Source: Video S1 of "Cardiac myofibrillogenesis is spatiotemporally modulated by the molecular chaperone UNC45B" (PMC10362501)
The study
The authors differentiate human embryonic stem cells (H9 line) into cardiomyocytes (CMs) in culture and study how sarcomeres, the contractile units of heart muscle, are assembled. They test the role of UNC45B, a molecular chaperone found mainly in skeletal and cardiac muscle, by deleting its gene with CRISPR-Cas9.

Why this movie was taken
To compare living cultures of CMs from the unedited line and from a homozygous UNC45B knockout. Both come from a cardiac reporter line, MYH6:mCherry, in which mCherry marks cells expressing the cardiac myosin gene MYH6; the red signal is presumably this reporter. The clips seem to run one after the other, each labelled at top left: first "WT-CMs" (wild type), and at the end "UNC45B-/--CMs" (knockout). The black side bars are not part of the image. Many frames in the file are repeats. Differentiation day, frame interval, playback speed and scale are not given, and no clock or scale bar is visible in the frames supplied.

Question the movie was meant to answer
What movement, if any, do the reporter-positive cells show in each line, and do the two lines differ?

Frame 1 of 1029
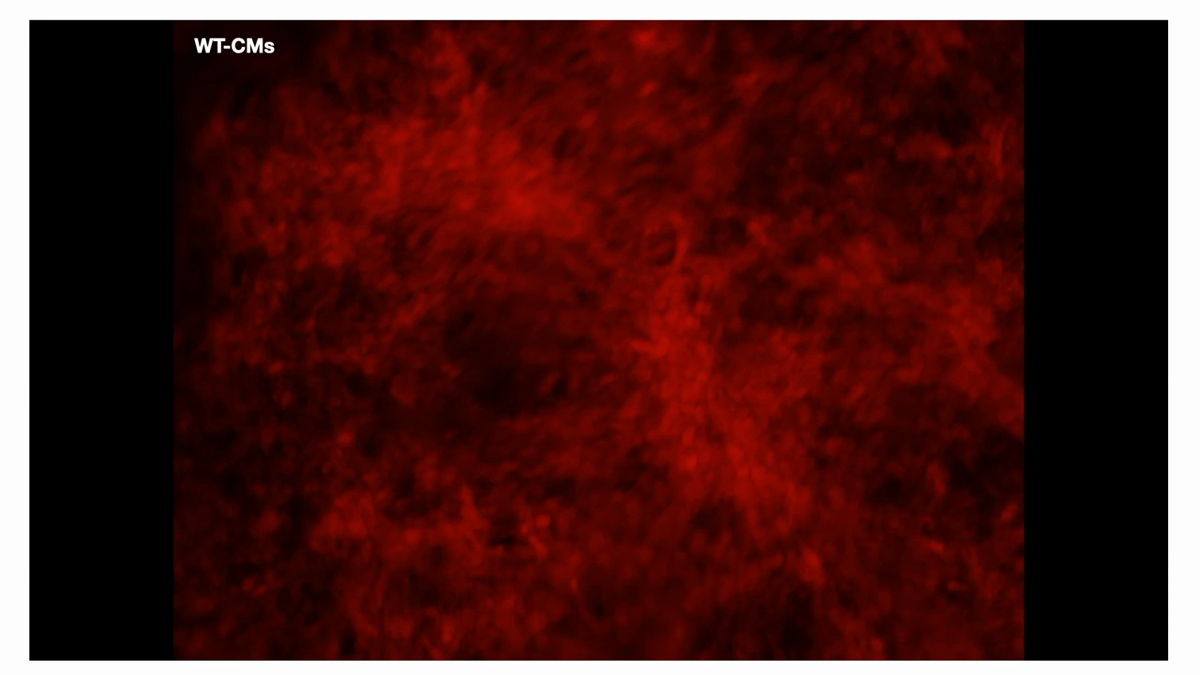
The wild-type culture has become a dense, near-continuous sheet of cardiomyocytes: MYH6:mCherry signal, which reports that cells have switched on the cardiac alpha-myosin gene, extends across almost the whole field. The signal is uneven. Brighter ridges are probably places where cells are piled thicker or express more reporter, and the dim central patch may hold fewer cardiomyocytes, non-cardiac cells, or tissue out of focus. Many cells look elongated, and neighbours run in similar directions around that patch, an arrangement that would let their forces add up.

In such cultures generally, pacemaker-like cells depolarise spontaneously, gap junctions spread the action potential, and calcium entering the cytoplasm frees actin for myosin. Sarcomeres then shorten, and adherens junctions and desmosomes pass the pull from cell to cell, so the sheet twitches. Myosin heads need chaperones to fold, and UNC45B is the striated-muscle one; losing it should leave the cardiac gene programme able to run while thick filaments fail to assemble properly. The experiment asks whether that costs the cells their beat.

The reporter marks cell identity, not sarcomeres or calcium, so contraction can only show as tissue displacement. One still cannot tell whether this sheet is resting or mid-beat.

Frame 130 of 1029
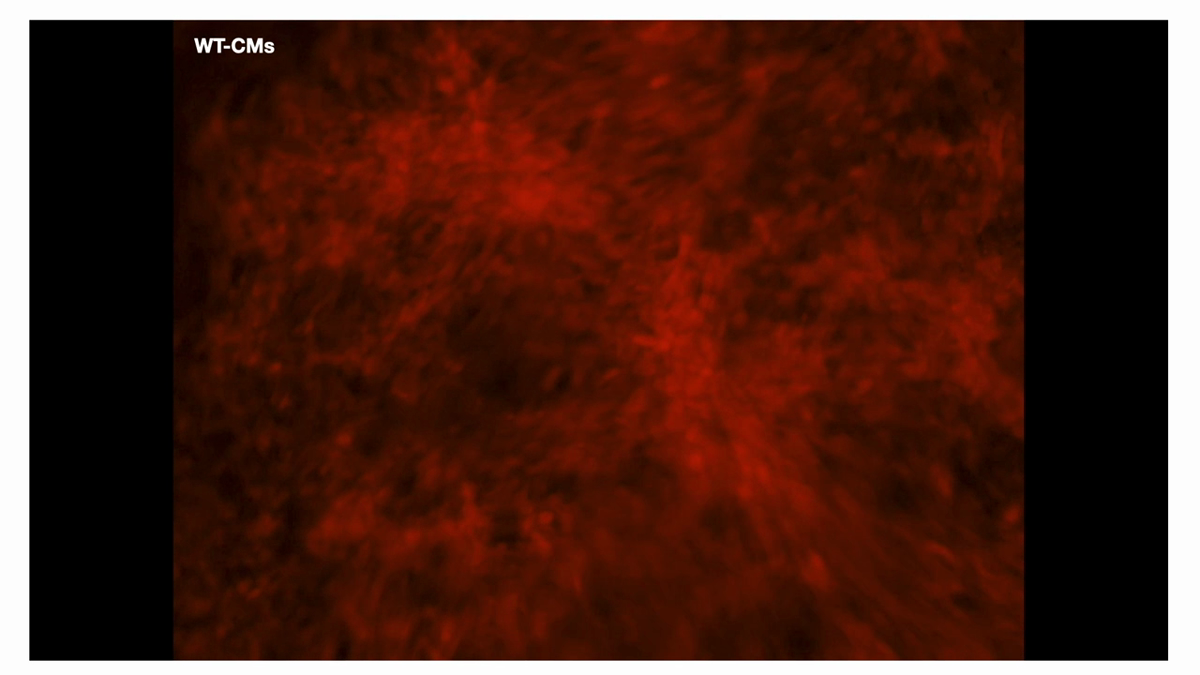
The wild-type cardiomyocytes are beating as a connected sheet. The opening image is held for about 40 frames, so stillness there says nothing about the cells; once the recording plays, the sheet contracts and recoils about every 16 frames, and by the current frame it is near the peak of its sixth contraction. The ring of cells atop the bright central ridge narrows and shifts with each contraction, then recovers its outline. The opening image matches a partly contracted sheet whose ring has recovered while the fan of cells below the ridge is still drawn up, so it was not at rest.

Strain is uneven but widespread. The fan moves most, by roughly 3% of the field's width, the dim patch and the lower-left clusters move more than the ring itself, and only the far left margin barely shifts. Such gradients mean tissue is shortening, not a dish sliding. Streaks mark the fastest-moving regions as motion blur.

Underneath, each twitch probably reflects a calcium rise engaging myosin, and the recoil calcium reuptake plus elastic restoring force. The single field-wide signal step is too abrupt and uniform to be changing MYH6 expression. Without a clock, the rhythm cannot be converted to beats per minute.

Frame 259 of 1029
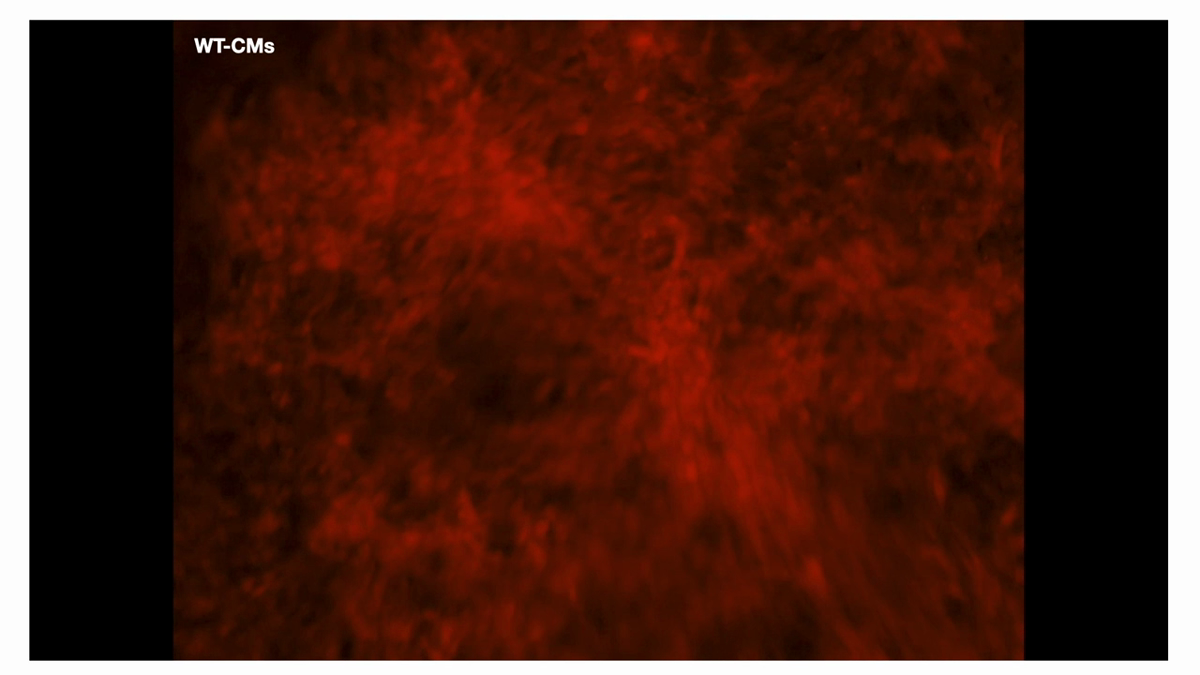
The wild-type sheet keeps a steady rhythm, completing about eight more contractions since frame 130, one every 16 frames or so, and returning each time to nearly the same resting shape. At frame 173 the ring is pinching early in a contraction and at 195 the whole sheet is contracted. The similar open shapes at 216 and 237 are not one quiet phase: both fall early in a contraction, with a full beat between them.

The regions take turns in a fixed order. At 173 the tissue above the ring and the ring itself are already displaced while the fan below the ridge has hardly moved; now the ring has reopened and the fan, streaked, is still recoiling. The fan therefore lags in both contraction and relaxation, by about a quarter of the cycle, and its streaking is a late recoil, not a focus shift. While the fan is still contracted, the tissue above the ring swings slightly past its resting place, as if its relaxed cells were being stretched by neighbours still pulling.

The order could follow the electrical wave, but in other stem-cell-derived cardiomyocyte sheets excitation swept one way while contraction began at several sites [PMC7511828], so motion alone cannot locate the pacemaker.

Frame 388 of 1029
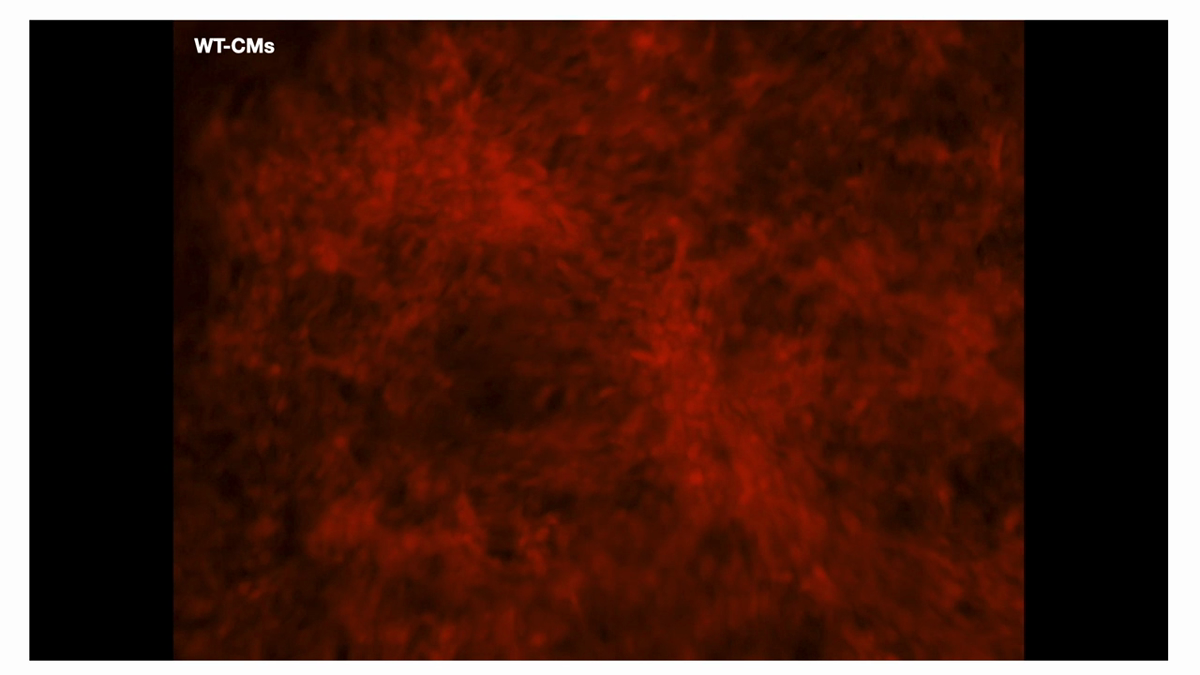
The wild-type cardiomyocytes complete about eight further beats at an unchanged pace and spend roughly half of each cycle displaced. At frame 302 the ring atop the ridge is pinched and the fan below is also drawn up, so the whole sheet is near full contraction. At 281 and 345 the sheet is close to rest in different beats, and the outlines nearly match. Such faithful return suggests that titin, the matrix and cell-cell junctions store elastic energy while myosin pulls, then restore cell length as calcium falls and crossbridges detach.

The fan resolves into separate bodies at 281 and 345 but is still drawn up at 323 and 367, when the ring has already reopened. The same order in beat after beat makes a random focus shift unlikely and supports a real lag between the two regions. Now the sheet is finishing another recoil, the fan again last.

The dim patch keeps its shape at 302 but is carried along with its neighbours by about 2% of the field's width, so it is mechanically coupled to them; whether its own cells pull cannot be told. Reporter level shows no lasting rise that would suggest changing expression.

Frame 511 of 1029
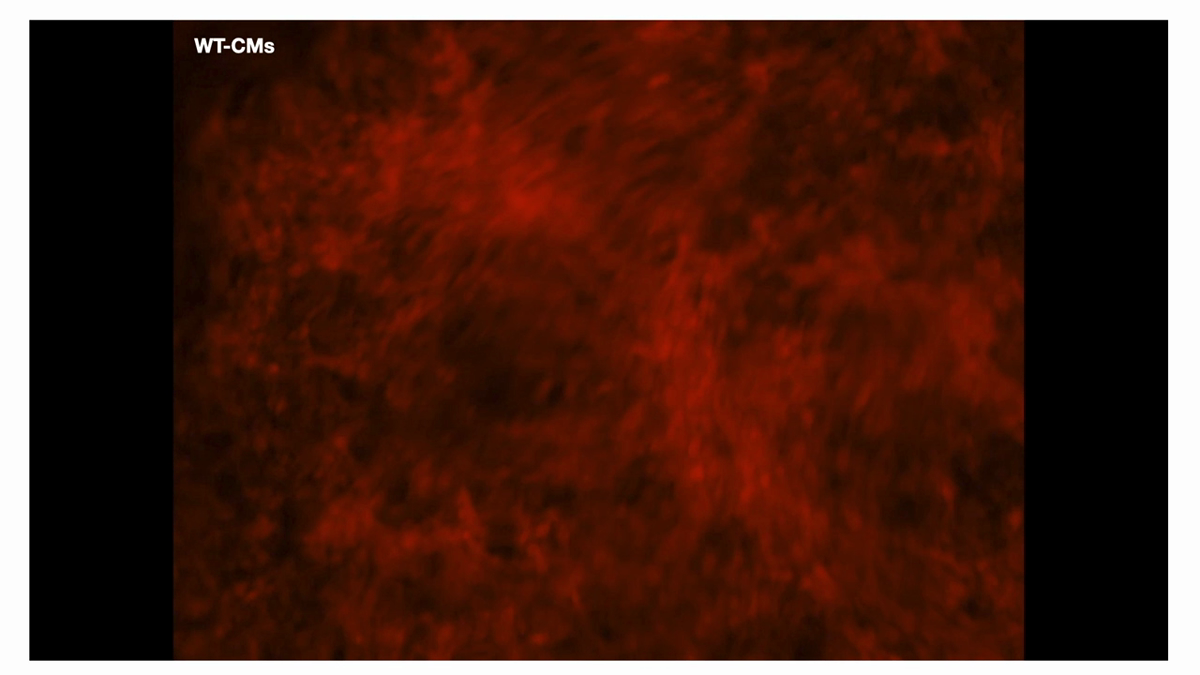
The wild-type sheet beats on through seven or eight more contractions and is starting another when its clip runs out. Frames 409 and 470 are not the same moment of the beat: at 470 the sheet is fully relaxed, while at 409 the tissue above the ring has already begun to move and the fan has not. Frames 429 and 491 catch the sheet near full contraction, and 449 catches the recoil, with the ring open and the fan still drawn up. The nearly identical resting shapes from beat to beat show no contracture or net migration.

The current frame is early in a contraction: the ring is displaced and the tissue above it streaks, but the fan has moved only about a fifth of its usual distance. Calcium is therefore probably still rising or newly high in the late-moving cells. The lower-left clusters and dim patch have moved little for the same reason; at full contraction they shift too, and the distance from ring to lower fan shortens by roughly 7%, as expected of shortening tissue.

Around frame 495 the sheet jumps from full contraction back to an early-contraction shape with no recoil between. That is faster than any other relaxation here, so skipped frames are likelier than a premature beat.

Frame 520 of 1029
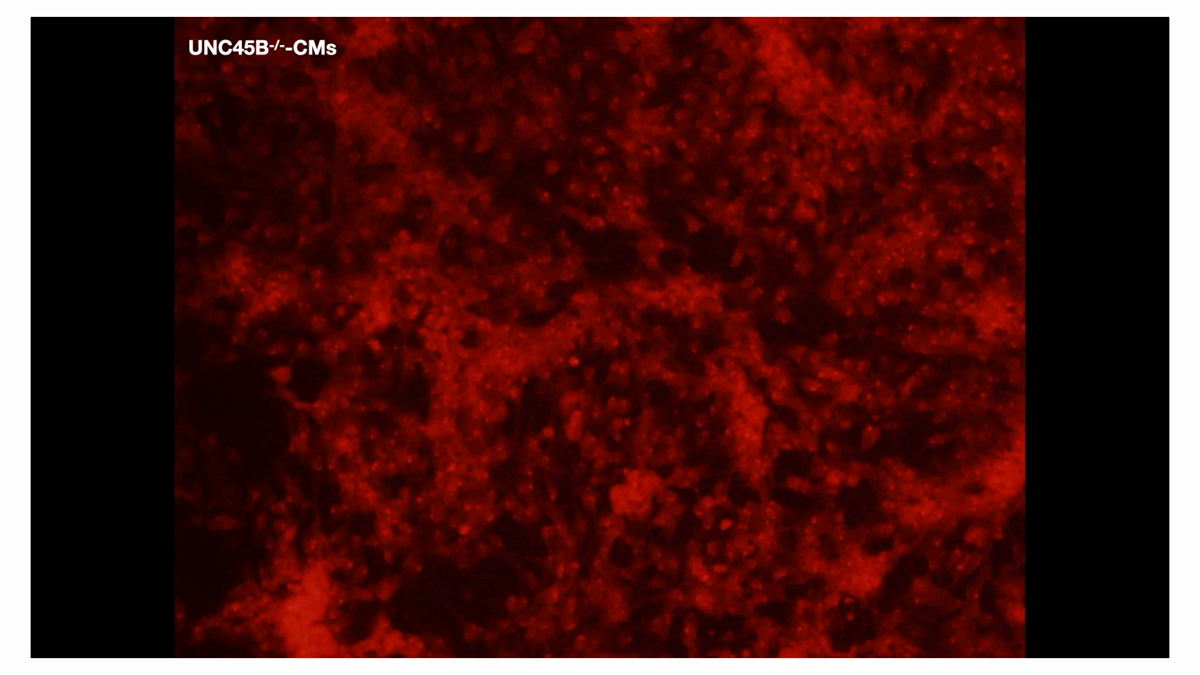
The movie now turns to a separate culture, the UNC45B knockout, so this change is not something the wild-type sheet did; that sheet was last seen still displaced at frame 513. Knockout cells express MYH6:mCherry across much of the field, so losing the chaperone has not stopped them from entering the cardiac programme or switching on this myosin gene. Any defect would therefore lie later, probably in folding myosin heads and building thick filaments.

Many of these cells look compact or rounded and separately resolved, grouped in patches and bands around reporter-poor gaps, with little of the shared alignment seen in wild type. Weak internal tension could explain this, since pulling on neighbours helps cardiomyocytes elongate and align, but plating density, differentiation efficiency or focus could too. The small bright points might be rounded or dying cells, or reporter aggregates.

The cells and gaps hold position from 519 to 520, but this is too brief, and may include a repeated frame, to say whether they beat.

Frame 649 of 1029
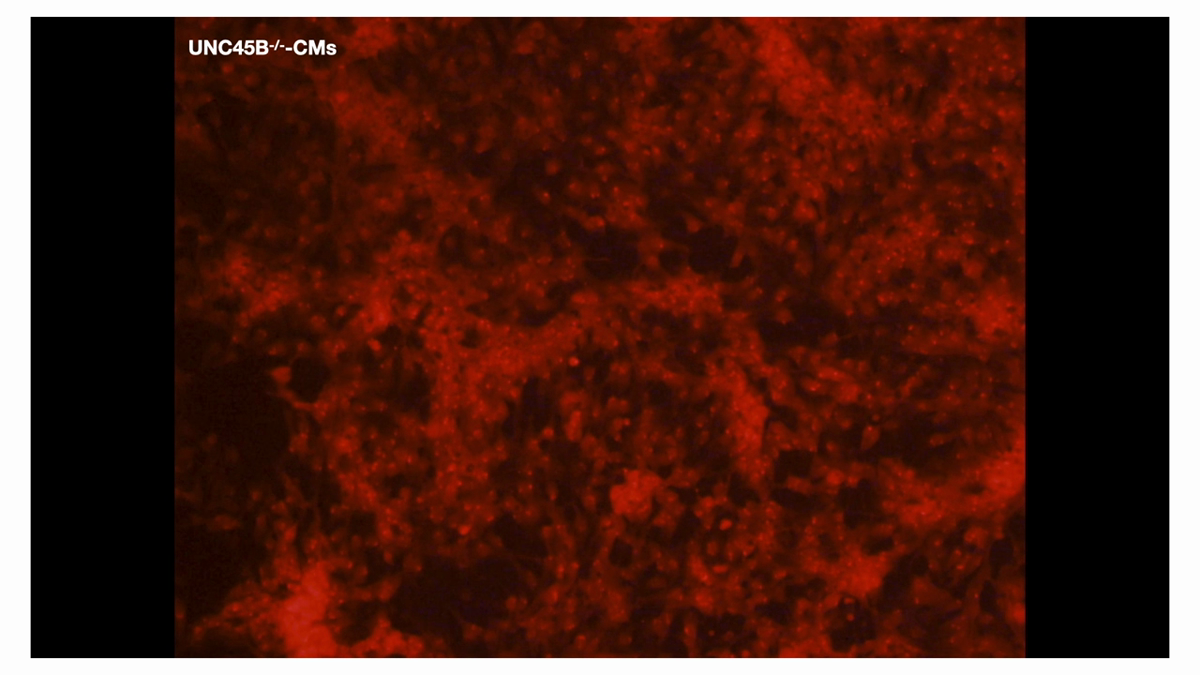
The knockout cardiomyocytes show no detectable beat. The first 20 or so frames of this clip are a held image, but from about frame 541 fresh exposures arrive at the same pace as in the wild-type clip, and cells, bands and reporter-poor gaps stay in place throughout, not just at a few moments. A thin cellular strand curving around the round gap near the left edge should deform if its neighbours pulled, yet it keeps its curve. In this many playing frames the wild-type sheet made six or seven beats. The brightening as the clip starts to play includes cell-free gaps, so it is not reporter induction.

Persistent MYH6:mCherry with no visible shortening fits a failure downstream of cardiac identity. Without UNC45B, myosin heads probably misfold and are degraded, leaving too few working thick filaments to pull on actin. In zebrafish and frogs, losing Unc45b likewise disorganises the filaments and causes paralysis [PMC9331494], and frog mutants have no heartbeat [PMC2919470].

Stillness alone cannot separate this from absent pacemaking or calcium release; cells might still fire without shortening. Twitches confined to single cells or too small to resolve remain possible.

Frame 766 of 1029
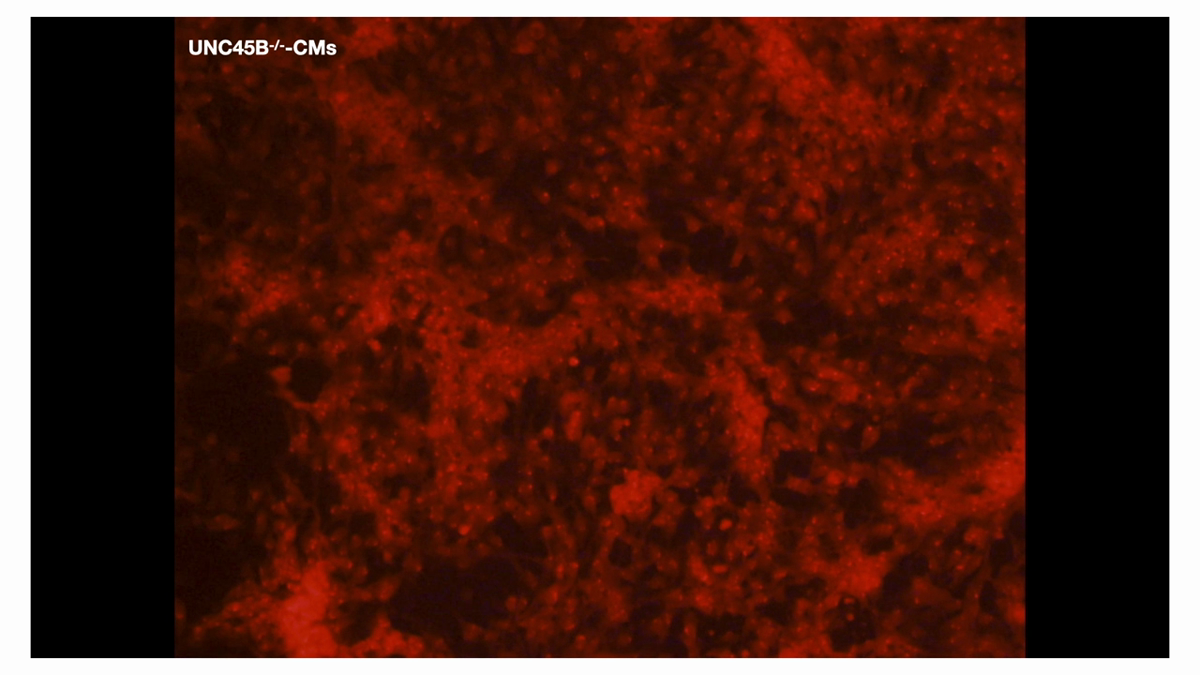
The knockout cardiomyocytes remain mechanically quiet. From frame 649 to 766 the cellular strand beside the round gap, the branching band of cells near the centre and the separate bodies around it keep their positions and sharpness, with neither the recoil nor the streaking that marked wild-type beats. At the wild-type rhythm these frames alone would hold about seven beats. No shared rhythm appears even at a small fraction of wild-type size, so a weak coordinated beat is unlikely too, provided both clips play at similar speed.

The cells also show no progressive shortening or pulling apart, so this does not look like a developing contracture or a sheet detaching. They probably keep their shape through adhesion and non-muscle myosin, which in other cells relies on the related chaperone UNC45A [PMC9331494]; that would let cardiomyocytes stay spread and attached while their sarcomeric myosin fails. MYH6:mCherry persists without lasting change. Calcium or voltage recording would be needed to show whether these cells still fire.

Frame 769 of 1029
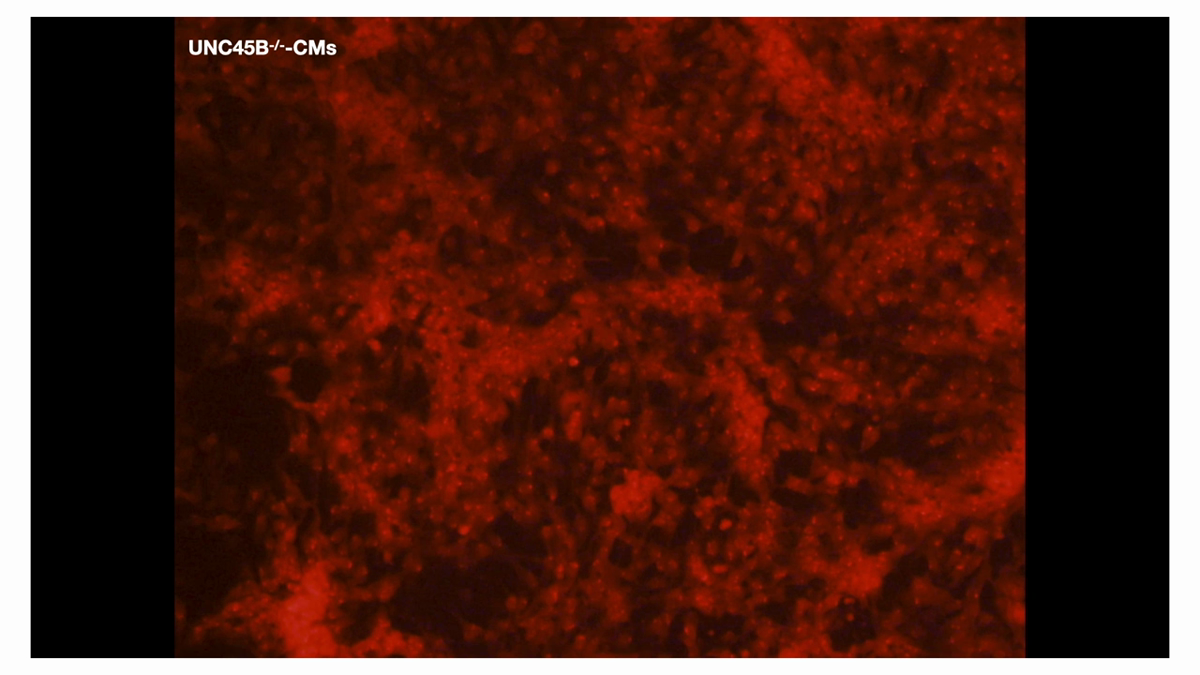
The knockout cardiomyocytes stay still from frame 766 to 769: the branching band, the compact cluster below it and the small rounded cells beside them keep their outlines and spacing. Cell edges look slightly crisper in the last two frames, but nothing is displaced, so this is not shortening.

These neighbouring frames show no twitch at this moment, but the window is very short and may include repeats, so it adds little to the longer stillness already seen. The cells still carry MYH6:mCherry, so the simplest reading remains that they kept their cardiac identity but lack enough folded sarcomeric myosin to generate visible force. Whether calcium still rises and falls inside them cannot be seen with this reporter.

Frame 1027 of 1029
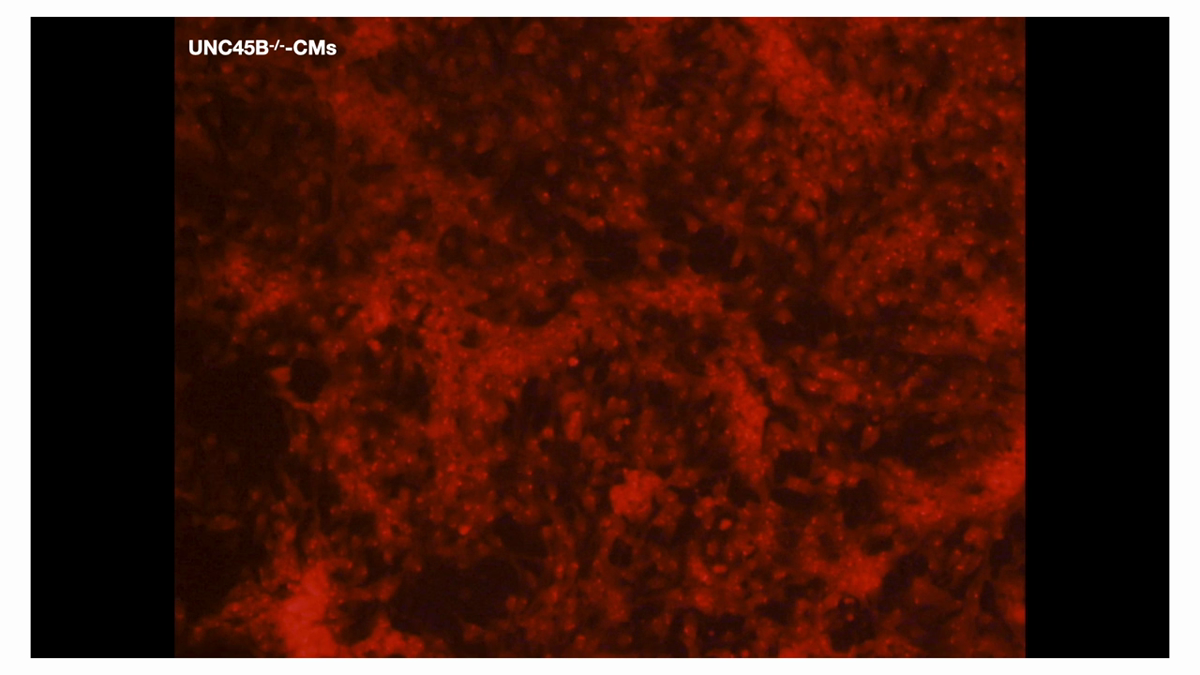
The knockout cardiomyocytes end the movie as they began it, without a visible beat. Throughout frames 769 to 1027, including the stretch after 855, the branching band, the compact cluster below it and the rounded cells between them keep their shape and spacing, and no region streaks or recoils. The knockout clip has now run about as many frames as the wild-type clip, in which the sheet contracted and relaxed about 30 times. Any coordinated motion here is far below a hundredth of the wild-type displacement of the fan, though a tiny twitch in a single cell could still escape notice.

MYH6:mCherry persists, so cardiac identity and contraction have come apart. The likeliest cause is that, without UNC45B, too little sarcomeric myosin folds and assembles into thick filaments to shorten the cells. In a companion movie from the same study, knockout cells made to express UNC45B again do beat rhythmically, which supports loss of the chaperone itself as the cause. Neither movie shows the molecular step; sarcomere staining and calcium imaging would locate the failure.

